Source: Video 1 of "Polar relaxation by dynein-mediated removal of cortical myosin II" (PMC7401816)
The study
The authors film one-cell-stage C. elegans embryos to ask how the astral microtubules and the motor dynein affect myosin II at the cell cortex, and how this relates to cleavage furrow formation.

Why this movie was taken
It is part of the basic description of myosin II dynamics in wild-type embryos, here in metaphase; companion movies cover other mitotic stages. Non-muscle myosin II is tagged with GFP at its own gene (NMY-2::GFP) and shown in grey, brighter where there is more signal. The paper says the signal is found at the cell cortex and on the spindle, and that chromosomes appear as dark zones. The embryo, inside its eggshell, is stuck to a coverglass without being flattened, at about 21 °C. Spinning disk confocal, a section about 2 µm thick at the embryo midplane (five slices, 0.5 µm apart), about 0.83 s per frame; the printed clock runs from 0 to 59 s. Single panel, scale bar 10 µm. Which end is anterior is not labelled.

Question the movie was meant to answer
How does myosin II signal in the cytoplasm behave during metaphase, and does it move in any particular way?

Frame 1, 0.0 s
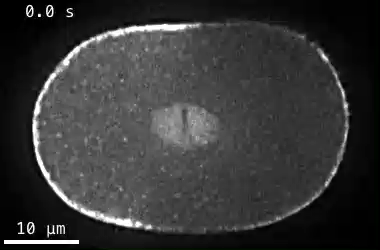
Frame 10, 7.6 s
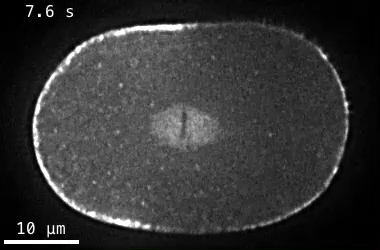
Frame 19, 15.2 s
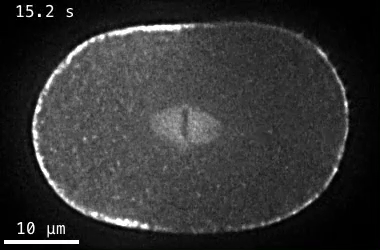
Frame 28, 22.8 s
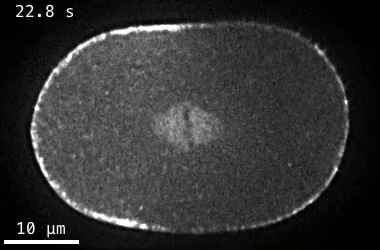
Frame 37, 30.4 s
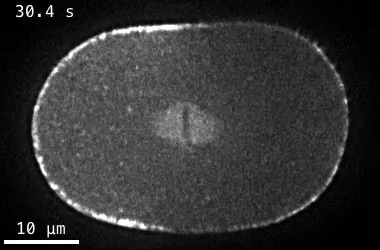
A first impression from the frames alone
Cytoplasmic myosin particles move randomly, with no common direction in metaphase. Over 107 tracks the mean drift toward the nearer spindle pole is 0.002 ± 0.006 µm/s, and mean squared displacement rises in proportion to time. One particle creeps in, goes back out and then hovers. The spindle is bipolar and astral microtubules should be present, so the lack of population transport suggests that myosin is not yet coupled to dynein, or that the pull or release at the cortex is not yet switched on. The randomness is measured; the switch is an inference.

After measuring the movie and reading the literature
Myosin specks wander randomly in metaphase cytoplasm
In one filmed worm embryo, before the chromosomes separate, small cytoplasmic specks of the motor protein myosin II jiggle with no detectable shared direction, as the source paper itself says.

In the one-cell worm embryo in metaphase, myosin II sits on the cortex, on the spindle and in small cytoplasmic specks. The first reader reported that the specks move randomly and proposed that a dynein-based transport switch is still off. The cause could not be tested here: no movie combines metaphase specks with a dynein marker or with dynein or microtubule loss.

The randomness holds in this embryo. Specks are real, with 42 tracks against one when frames are shuffled, and 79 of 89 lie in the anterior half. Of 89 tracks, 48 move net inward; mean velocity toward the nearer pole is 0.002 ± 0.007 µm/s and squared displacement rises nearly in proportion to time. Long runs are balanced, 2 inward and 1 outward. Bright injected specks drifting at 0.1 µm/s read back 0.077 ± 0.008.

Several results limit this. The 4 px linker recovers 2 of 60 injected specks at the anaphase-like speed of 0.6 µm/s, the 8 px linker 23 of 60, and dim specks are almost all missed. Mean drift barely separates anaphase V3 (0.022 ± 0.011 µm/s), and net-inward fraction misleads, since 118 of 164 tracks go inward in the dynein-depleted V4. Long runs are the better test: V2 late anaphase 8 inward, 0 outward of 44; V3 4 and 1 of 46; dhc-1 V4 0 and 0 of 164; lin-5 V5 0 and 0 of 25. Against the null, V2 before anaphase is inward-biased with the 8 px linker (10 and 3 of 76) but not with the 4 px one (2 and 3 of 72), and its last 28 s of metaphase hold only 8 tracks.

The interpretation is partly supported: absence of detectable transport is seen, a switch is not. The authors say pre-anaphase specks clear by anaphase onset and most moving particles leave the cortex; Fig. 3 shows such departures, and Redemann and colleagues saw no membrane invaginations in metaphase and many in anaphase. Onset of removal from the cortex is therefore likelier than coupling of the same specks. It stays an inference: 4 of 15 V2 tracks present before onset outlasted it, 2 by more than 10 s.

The finding is not new. The source text, two video legends and Fig. 1A state or show it, and the review history calls it Brownian. Methods scored velocity and transport in anaphase only, so only a metaphase number is added. I score it low.

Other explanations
1. The same specks become coupled to dynein at anaphase (first reader's switch). For: directional runs appear later; 4 of 15 V2 tracks outlast onset. Against: most do not, and the authors trace movers to the cortex. Not followed speck by speck with confidence. About 0.17.
2. A small transported minority is missed. For: fast and dim specks are poorly recovered; V2 with the 8 px linker is inward-biased before anaphase (8/3 and 2/0). Against: the stricter linker shows no bias (2/3 and 0/0), the 8 px linker in dense fields makes mislinks more likely (inference), and the main movie gives 3/2, and 8/13 at 4 sigma. About 0.12.
3. Noise or linking artefact. Against: 42 tracks against 1 when shuffled. Under 0.05.

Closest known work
PMC7401816 (source; opened): same statement from the same movie. Left as new: only the drift, run and MSD numbers for one compressed recording.
PMC2924899 (Redemann 2010; passages opened): membrane invaginations 0 in metaphase (n = 17 embryos), 29 ± 25 and 51 ± 18 in anaphase (n = 4), in parallel with cortical force activity. Same timing; differs in following membrane, in embryos with a weakened actomyosin cortex.
PMC6214656 and PMC5053539: search results only, not opened; background on LIN-5/GPR pulling.

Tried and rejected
Mean drift as main test: weak, since V3 anaphase gives only 0.022 ± 0.011 µm/s. Net-inward fraction: not specific, since dhc-1 V4 gives 118 of 164. Offset-corrected MSD fits: exponents 0.65-1.16, unstable. First injection run: too few recovered tracks and a numerical error. Dim injections: almost none recovered. Decline of specks: flat at an absolute threshold of 12, so not claimed from this file.

